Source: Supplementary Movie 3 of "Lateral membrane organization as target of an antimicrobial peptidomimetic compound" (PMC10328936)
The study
The authors ask how AMC-109, a synthetic cationic antimicrobial tripeptide mimic with a bulky hydrophobic residue, acts on lipid membranes, including membranes made from Staphylococcus aureus lipid extracts. They combine high-speed atomic force microscopy (HS-AFM), molecular dynamics simulations, leakage assays and lipidomics.

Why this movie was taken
It looks at the compound by itself. There are no cells and no membrane, only a freshly cleaved mica surface in buffer, scanned by HS-AFM. There is no fluorescent label; colour reports height, from black (0 nm) to white (5 nm). Bare mica is black; AMC-109 material on it is shown in yellow. Single panel. AMC-109 is added at 2 µg/ml (printed label) and raised to 4 µg/ml after 8:40 min, according to the supplement; the main text instead mentions 5 µg/ml. The printed clock, read as min:s, runs from 00:04 to 12:58. The frame interval is not stated for this movie. Scale bar 100 nm.

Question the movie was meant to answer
Does AMC-109 from solution appear on the mica surface, and if so in what form, and how does the surface change with time and concentration?

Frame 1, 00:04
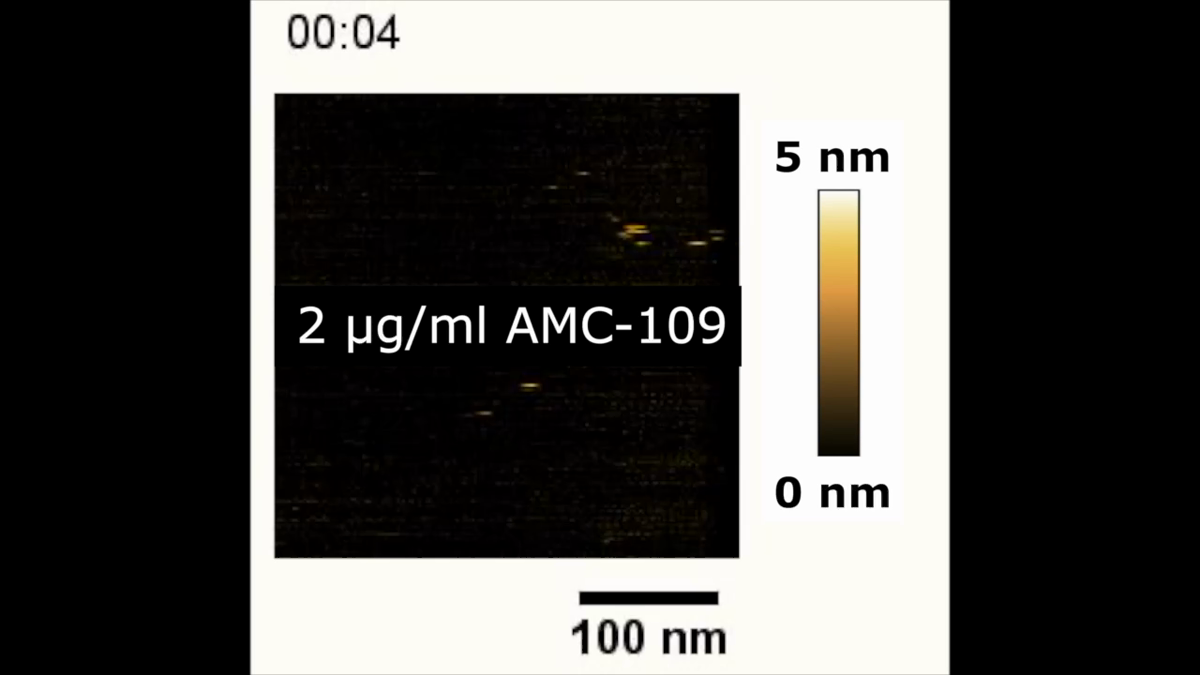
AMC-109 is a short peptide mimic that combines positive charges with a bulky hydrophobic residue. Cationic amphiphiles of this kind are known to bind negatively charged bacterial membranes, with the charges drawing them in and the hydrophobic part favouring insertion into lipid. The same hydrophobic part could also make the molecules associate with one another in water. Here lipid is left out. Freshly cleaved mica, flat and negatively charged in buffer, should attract the compound electrostatically without offering it a hydrophobic interior. The experiment therefore probes whether AMC-109 arrives as single molecules, too small to resolve easily, or as assemblies already formed in solution, and whether coverage depends on time and concentration.

At 2 µg/ml, the mica is still essentially bare, with almost the whole visible surface near zero height. A few contacts stand a few nanometres tall and roughly 10–20 nm long, but most span only one or two scan lines. Material that short-lived has probably touched down and then left, slid or been pushed by the tip before the next line; brief tip instability could leave similar streaks. One small cluster spans several lines and may be held slightly longer. Stable adsorption is not yet established, and the label hides the middle of the surface.

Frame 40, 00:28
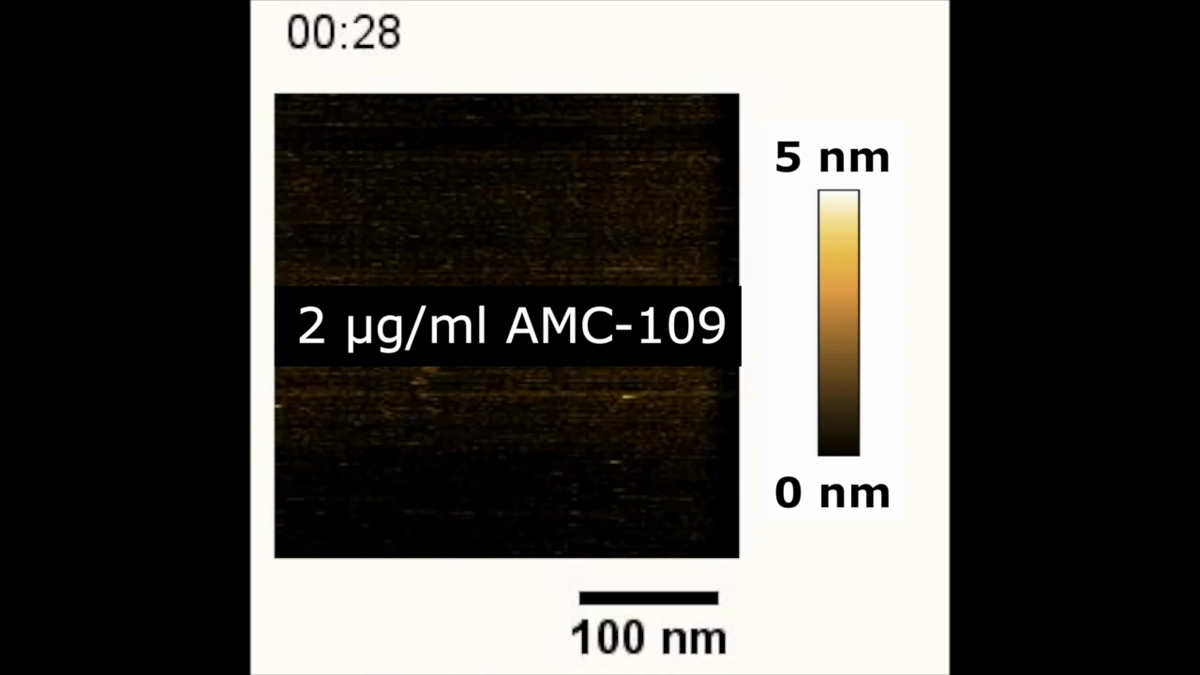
AMC-109 is still visiting the mica rather than building up on it: 24 s on, at 2 µg/ml, the visible surface remains largely bare, and the small cluster seen at the start has not stayed in place. At 00:08 and again at 00:10 a compact particle, roughly 10–15 nm across and about 3 nm tall, sits still long enough to be traced over many scan lines, but the two positions are about 40 nm apart and it is gone by 00:12. At 00:26 another visitor near the top edge appears as two parts within about 30 nm, probably because it moved during the scan or two assemblies landed together; it too is gone by 00:28. A molecule of this size should measure only a nanometre or two, so these particles are probably assemblies of several molecules, even allowing for tip broadening. Their loss within one or two scans suggests a weak hold on mica, through desorption, sliding or displacement by the tip. Now only brief contacts of one or a few lines remain.

The faint, broad height bands change between scans and follow the scan direction, so they fit baseline drift better than a growing film, and the dense streaking near 00:24 probably reflects unstable tip tracking.

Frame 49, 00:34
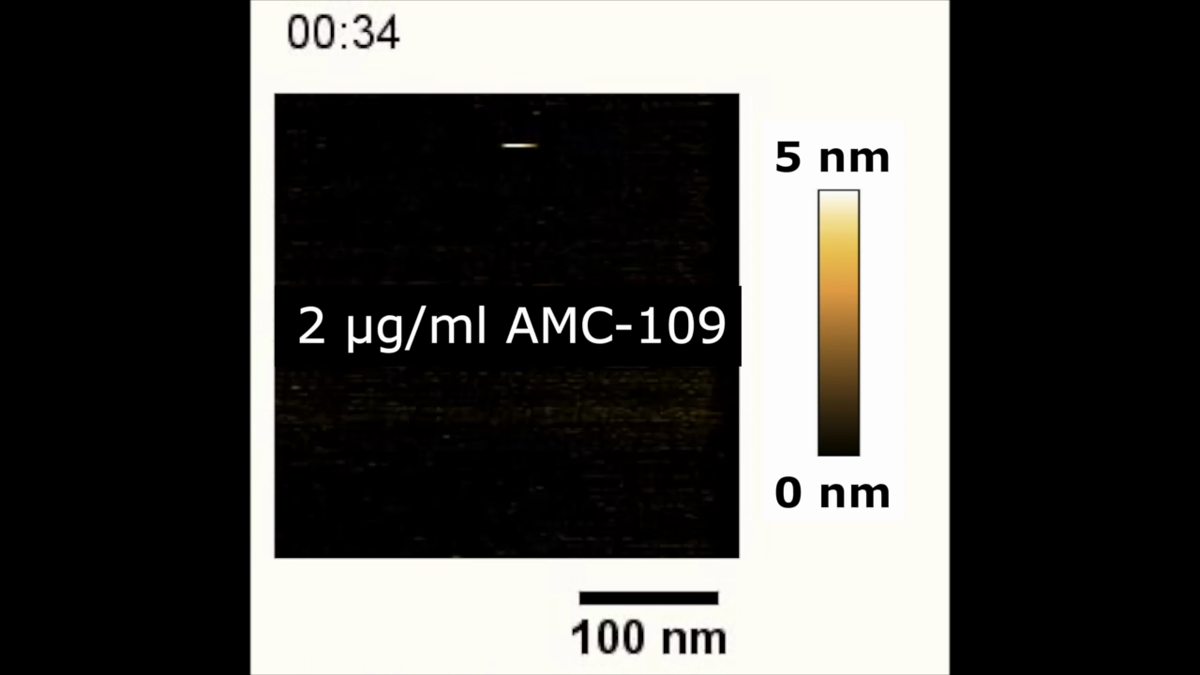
AMC-109 still comes and goes on mica at 2 µg/ml, without building lasting coverage. At 00:30 one probable assembly about 20 nm wide stays long enough to be traced over many lines, alongside a smaller particle and a slanting trail that suggests material sliding or being pushed by the tip. None of these is recognisable in place at 00:32. By 00:34 the main contact is a single-line streak about 25 nm long, so that material either left or moved within one line, or the tip briefly lost tracking. Repeated short stays support weak, reversible binding, although tip displacement remains possible.

The whole surface reads several nanometres higher at 00:30 and 00:32, then returns to near zero at 00:34. A film covering and leaving the mica so evenly within seconds is unlikely, with no patches or advancing edge seen; a baseline offset is more likely, so absolute heights in those scans cannot be trusted.

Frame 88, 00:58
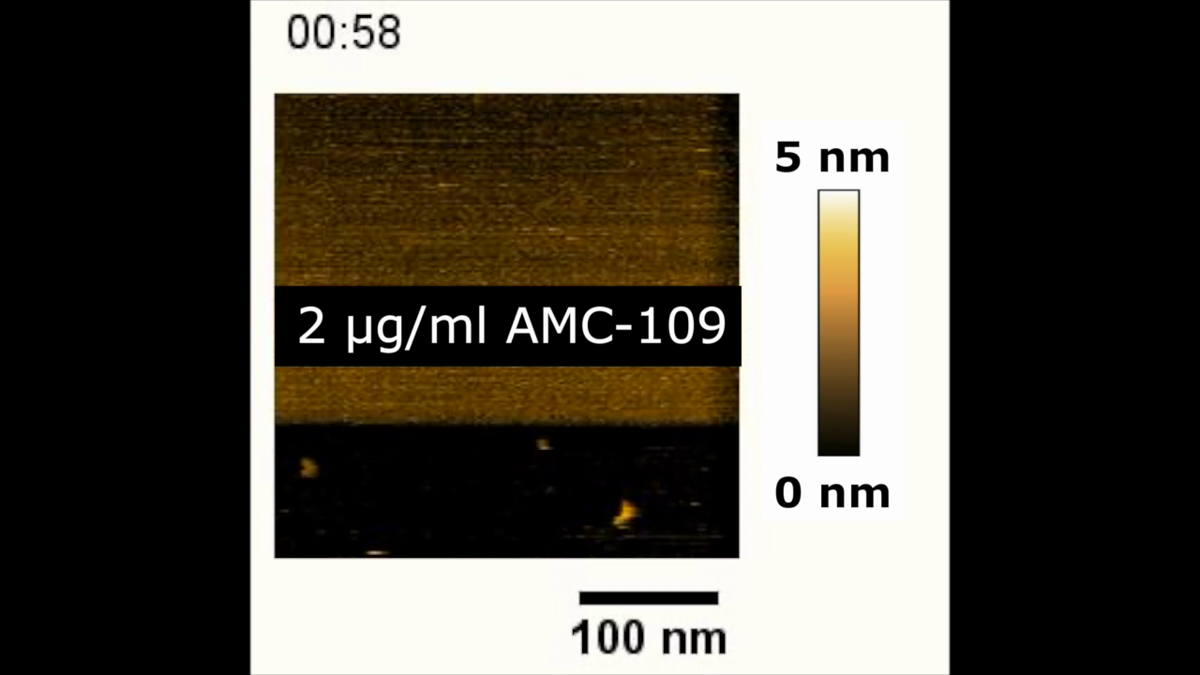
AMC-109 assemblies now land more often, or stay longer, on mica at 2 µg/ml, although no lasting layer forms. Until 00:48 the mica shows mostly one- or two-line contacts; one compact particle toward the lower right at 00:40 lasts a single scan. At 00:52 and 00:54, compact particles about 10–20 nm across and roughly 3 nm tall hold still long enough to be traced over many lines, alongside broken streaks that fit mobile or tip-disturbed material. By 00:58 three particles and a short contact lie within the lower part of the surface alone. With the labelled concentration unchanged, this could reflect continued mixing and arrival from solution, or just chance in such small numbers. The largest particle keeps its size, about 13 by 15 nm, while its position changes by roughly 25–70 nm between scans from 00:52 to 00:58. One assembly hopping or sliding across the mica would explain that; tip displacement or exchange with solution remains possible.

The raised upper region at 00:58 ends abruptly along a scan line across the full width, so it is a baseline jump during scanning rather than an AMC-109 film, and it strengthens the earlier reading of such offsets.

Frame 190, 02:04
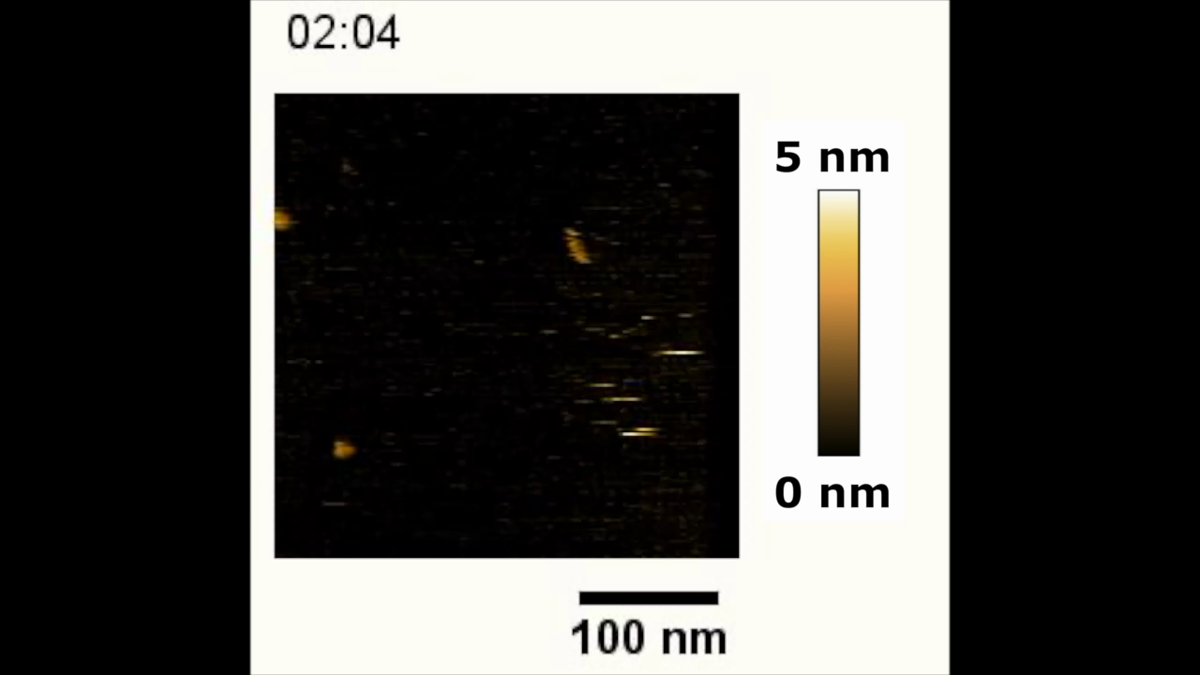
At 2 µg/ml, AMC-109 now occupies mica in two ways: at least one assembly stays put, while another of similar size keeps moving. The compact particle near the lower left edge at 00:58, about 10–15 nm across, is found in essentially every scan to 02:04, shifting only about 30 nm, slowly and in one direction. Between 01:10 and 01:52 it moves about 17 nm toward the right and upward, while a faint mark near the top edge, far lower than an assembly and probably a feature of the mica, also moves right by about 10 nm. The particle is therefore probably fixed to the mica while the sample drifts. It is the first to keep its place.

The contrasting assembly lies toward the lower right. From 01:06 to 01:56 a particle about 15 nm across and a little under 3 nm tall is seen there in most scans, displaced by roughly 15–55 nm each time and often reversing direction. The steady size suggests one assembly hopping or sliding across mica without leaving for long, though tip pushes or replacement by similar assemblies cannot be excluded. Clustered streaks at 01:42 and 02:04 fit others skating across mica or being dragged by the tip. By 02:04 it is no longer recognisable, whereas another anchored particle has appeared at the left edge.

Uneven holding might reflect local contacts with the mica or differences between assemblies. With the label gone by 01:32, the whole surface is visible and only a few particles occupy it, with no sign of a growing layer.

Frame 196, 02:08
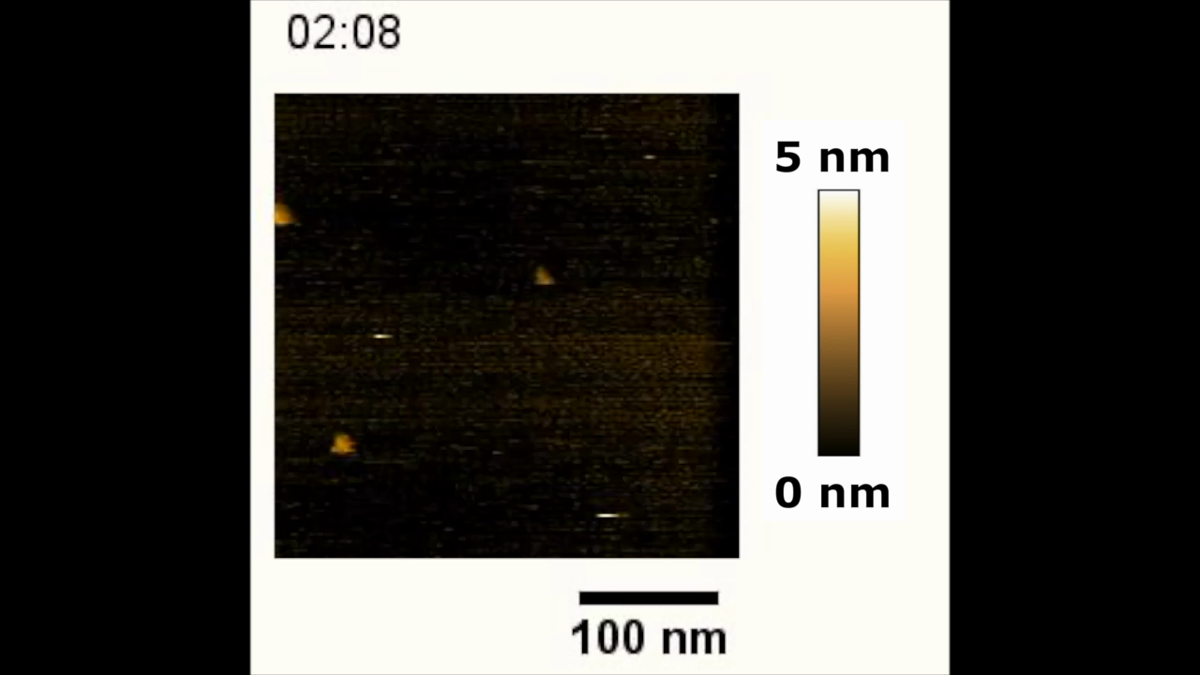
AMC-109 at 2 µg/ml still shows two kinds of hold on mica, and now they can be compared directly. Two compact particles, one at the left edge and one toward the lower left, shift together by only about 3 nm over 4 s, so both appear anchored while the sample drifts slightly. Against that reference, a third particle in the upper right half, drawn out and slanted at 02:04 as if it moved while being scanned, lies about 20 nm to the left at 02:06 and about 25 nm lower at 02:08. If it is one assembly, it is probably hopping or sliding across mica without leaving it. The change in direction argues against a steady drag by the tip, but individual tip pushes, or replacement by another particle, remain possible.

The cluster of streaks at 02:04 has gone, leaving only isolated contacts. The full-width bands at 02:06 are baseline jumps, so coverage has not grown.

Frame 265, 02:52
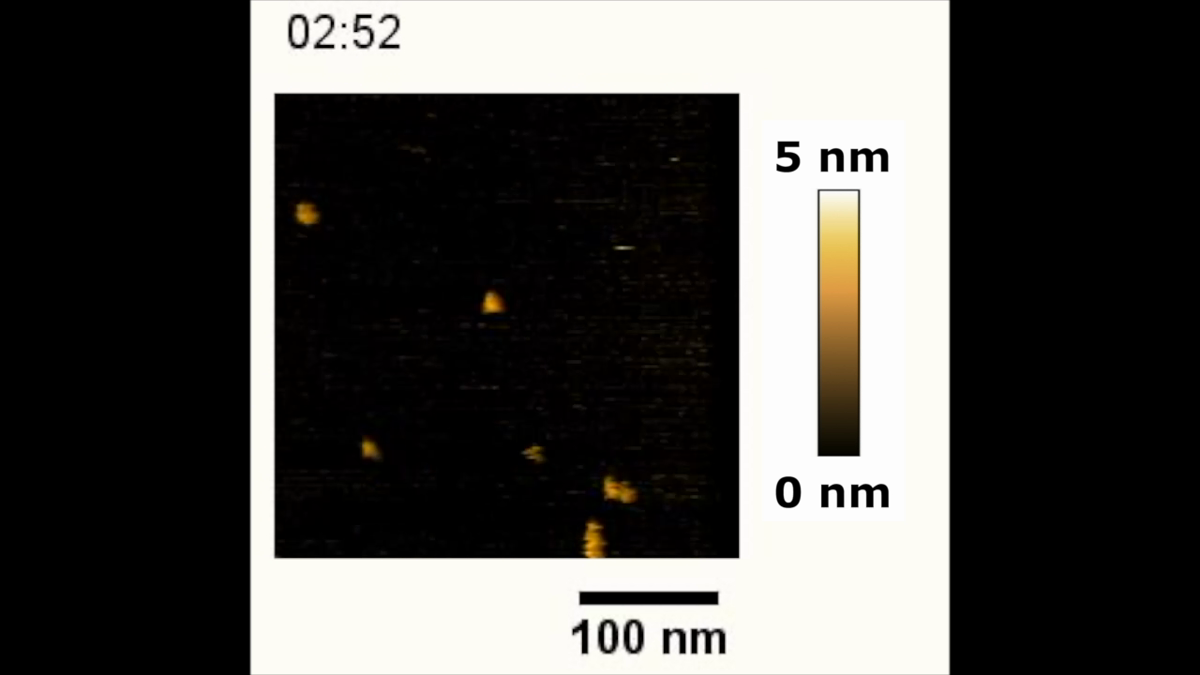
AMC-109 is now accumulating on mica at 2 µg/ml as separate assemblies, with no continuous film: six particles are traceable over several lines, against three at 02:08, but they still cover only about 1% of the surface. The two anchored particles on the left stay in place apart from a shared drift of about 15–20 nm. A third joins toward the lower right by 02:32 and remains at 02:52 within about 10 nm. A partner below it, seen from 02:42, slides about 35 nm in the first few seconds and then settles.

Holding is still uneven. One small particle near the centre keeps its place from 02:22 to 02:28, but afterwards particles there change position and number too much between scans to follow individually. Taller visitors, near or above 5 nm, come and go faster still: one toward the right edge at 02:24 is gone by 02:26, and one near the upper left corner at 02:26 is gone by 02:28. Their height suggests larger or stacked assemblies that desorbed, were dislodged or moved on.

By 02:52 the lower-right particle looks two-lobed and about 20–25 nm wide, which could mean an added assembly or movement during the scan. At unchanged concentration, rising occupancy probably reflects continued arrival plus longer retention, though six particles remain a small sample.

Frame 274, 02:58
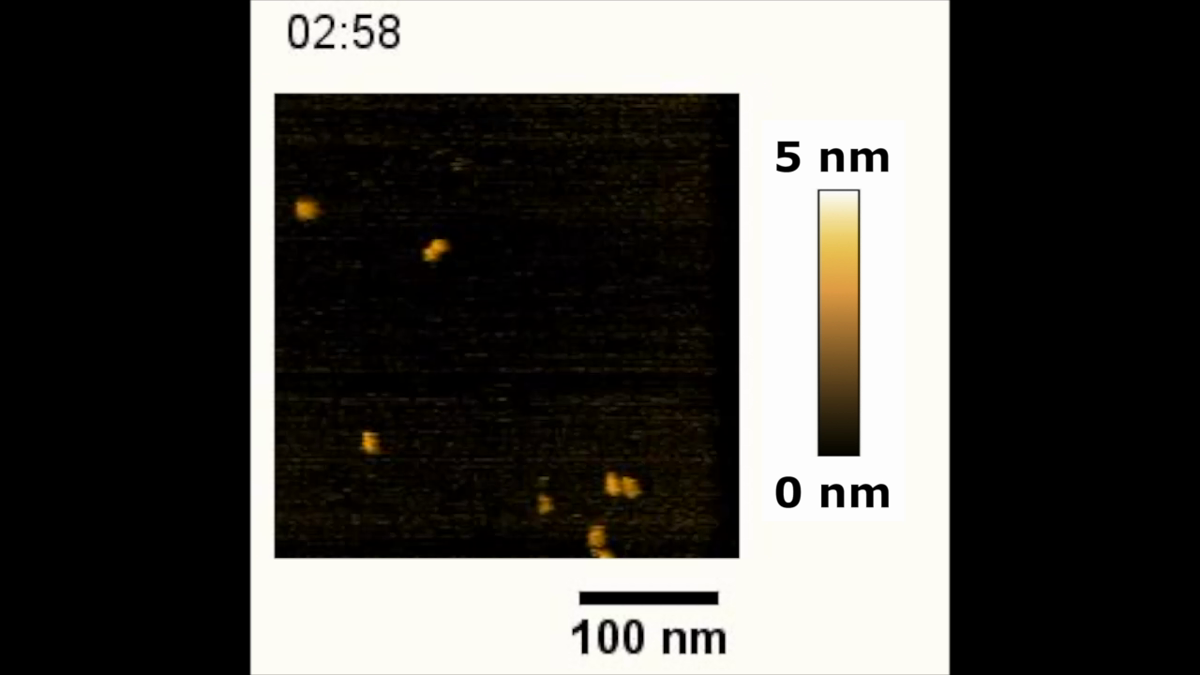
AMC-109 assemblies at 2 µg/ml now appear to sit side by side on mica without visibly merging. The lower-right particle has kept two lobes, about 12 nm apart, in every scan since 02:52, and a narrow gap now separates them. Of the two readings left open earlier, two neighbouring assemblies now fit better than motion during the scan. A double tip is unlikely, because the anchored particles on the left remain single. Charge repulsion might limit fusion, but the movie cannot test that.

The left-hand pair and lower-right group shift upward together by only 3–5 nm, consistent with drift. Others remain mobile: the central particle either jumped about 60 nm by 02:54 or was replaced, then nearly settled between 02:56 and 02:58. A smaller one near the lower-right group changes place by 25–55 nm per scan, and two visitors on the right are gone. Six occupied sites remain, so there is no net increase over these 6 s; the raised backgrounds at 02:54 and 02:56 are baseline shifts.

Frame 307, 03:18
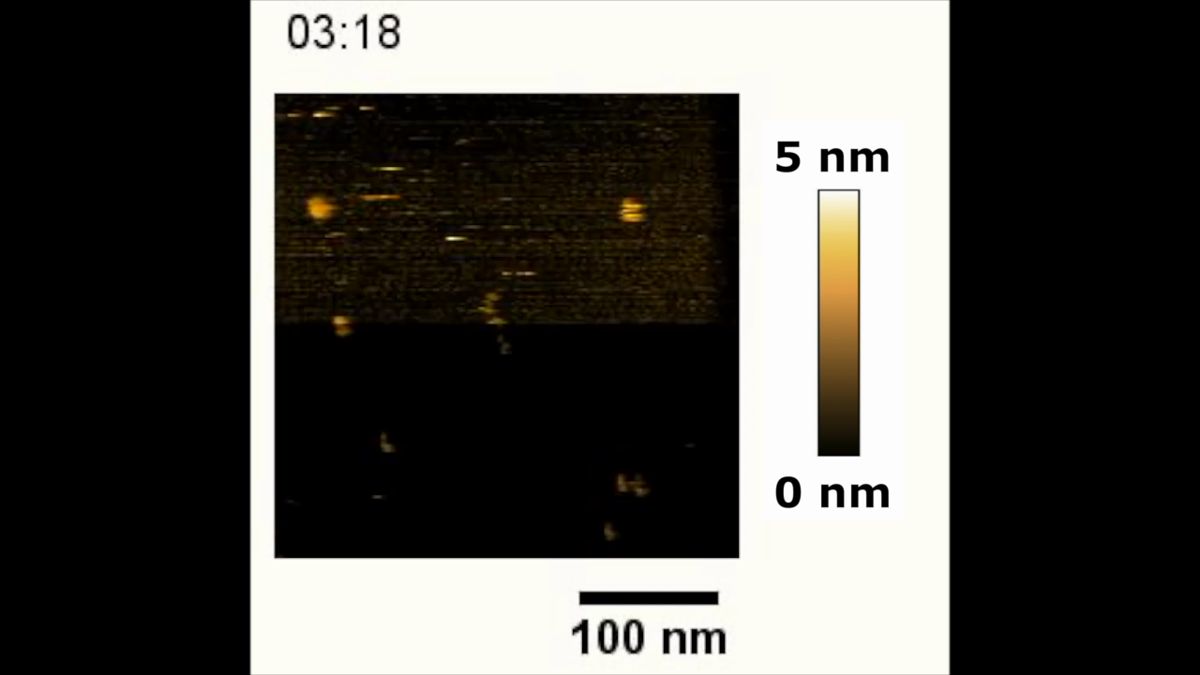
AMC-109 continues to exchange and wander on mica at 2 µg/ml around a small anchored population, with little net accumulation. The two left-hand anchors and the lower-right group share a drift of only about 10 nm over 20 s, and the two-lobed pair stays unmerged, strengthening the case for neighbouring assemblies.

Other assemblies are held less firmly. One near the top edge stays for at least 4 s from 03:02 but is gone by 03:10. Another sits about 30 nm from the lower-left anchor at 03:10, then leaves by 03:12 without forming a lasting pair. The left-central particle, if it is the same one throughout, sometimes shifts only about 10 nm between scans and at other times jumps 40–60 nm, repeatedly reversing direction. Pauses broken by jumps fit hopping or sliding better than steady tip drag; replacement remains possible. A new assembly appears at upper right by 03:18.

The shared dimming from 03:12, sharply bounded at 03:18, is a lowered baseline rather than desorption, though it could hide weaker contacts.

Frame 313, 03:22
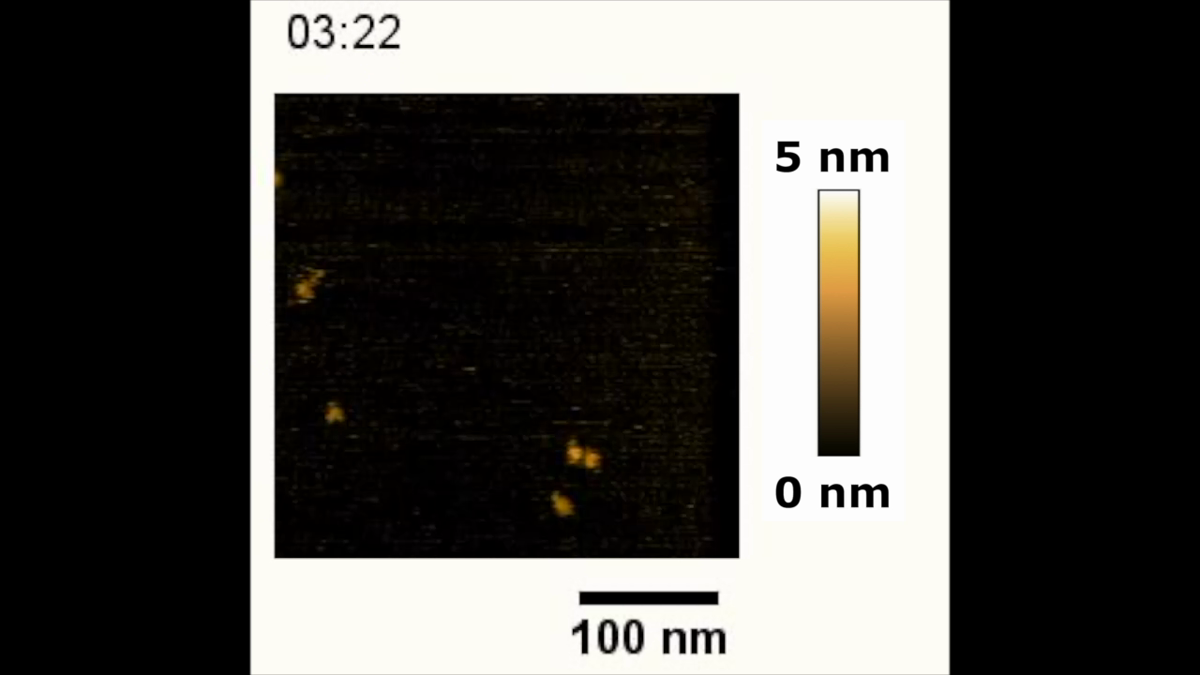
The more firmly held AMC-109 assemblies stay on the mica at 2 µg/ml, while two other assemblies are lost from their places. The lower-left particle, the lower-right pair and the particle below that pair all shift together by about 40 nm, as does the upper-left particle, now cut off by the edge. They keep their spacing, so the scanned area moved rather than each assembly. Against that shift, the left-middle particle is displaced by roughly 10 nm and looks drawn out, so it may have slid or been nudged. The pair keeps its two lobes, about 13 nm apart, and still shows no merging.

The upper-right assembly and the wandering central one should still be in view, but neither is recognisable. At 03:20 nearly the whole surface reads at the top of the height range, then recovers. This is tip or baseline disruption, not a film, and it may have dislodged them; desorption or movement elsewhere remains possible. The firmly held particles regain their height signal, which supports the dimming at 03:18 having been a baseline effect.

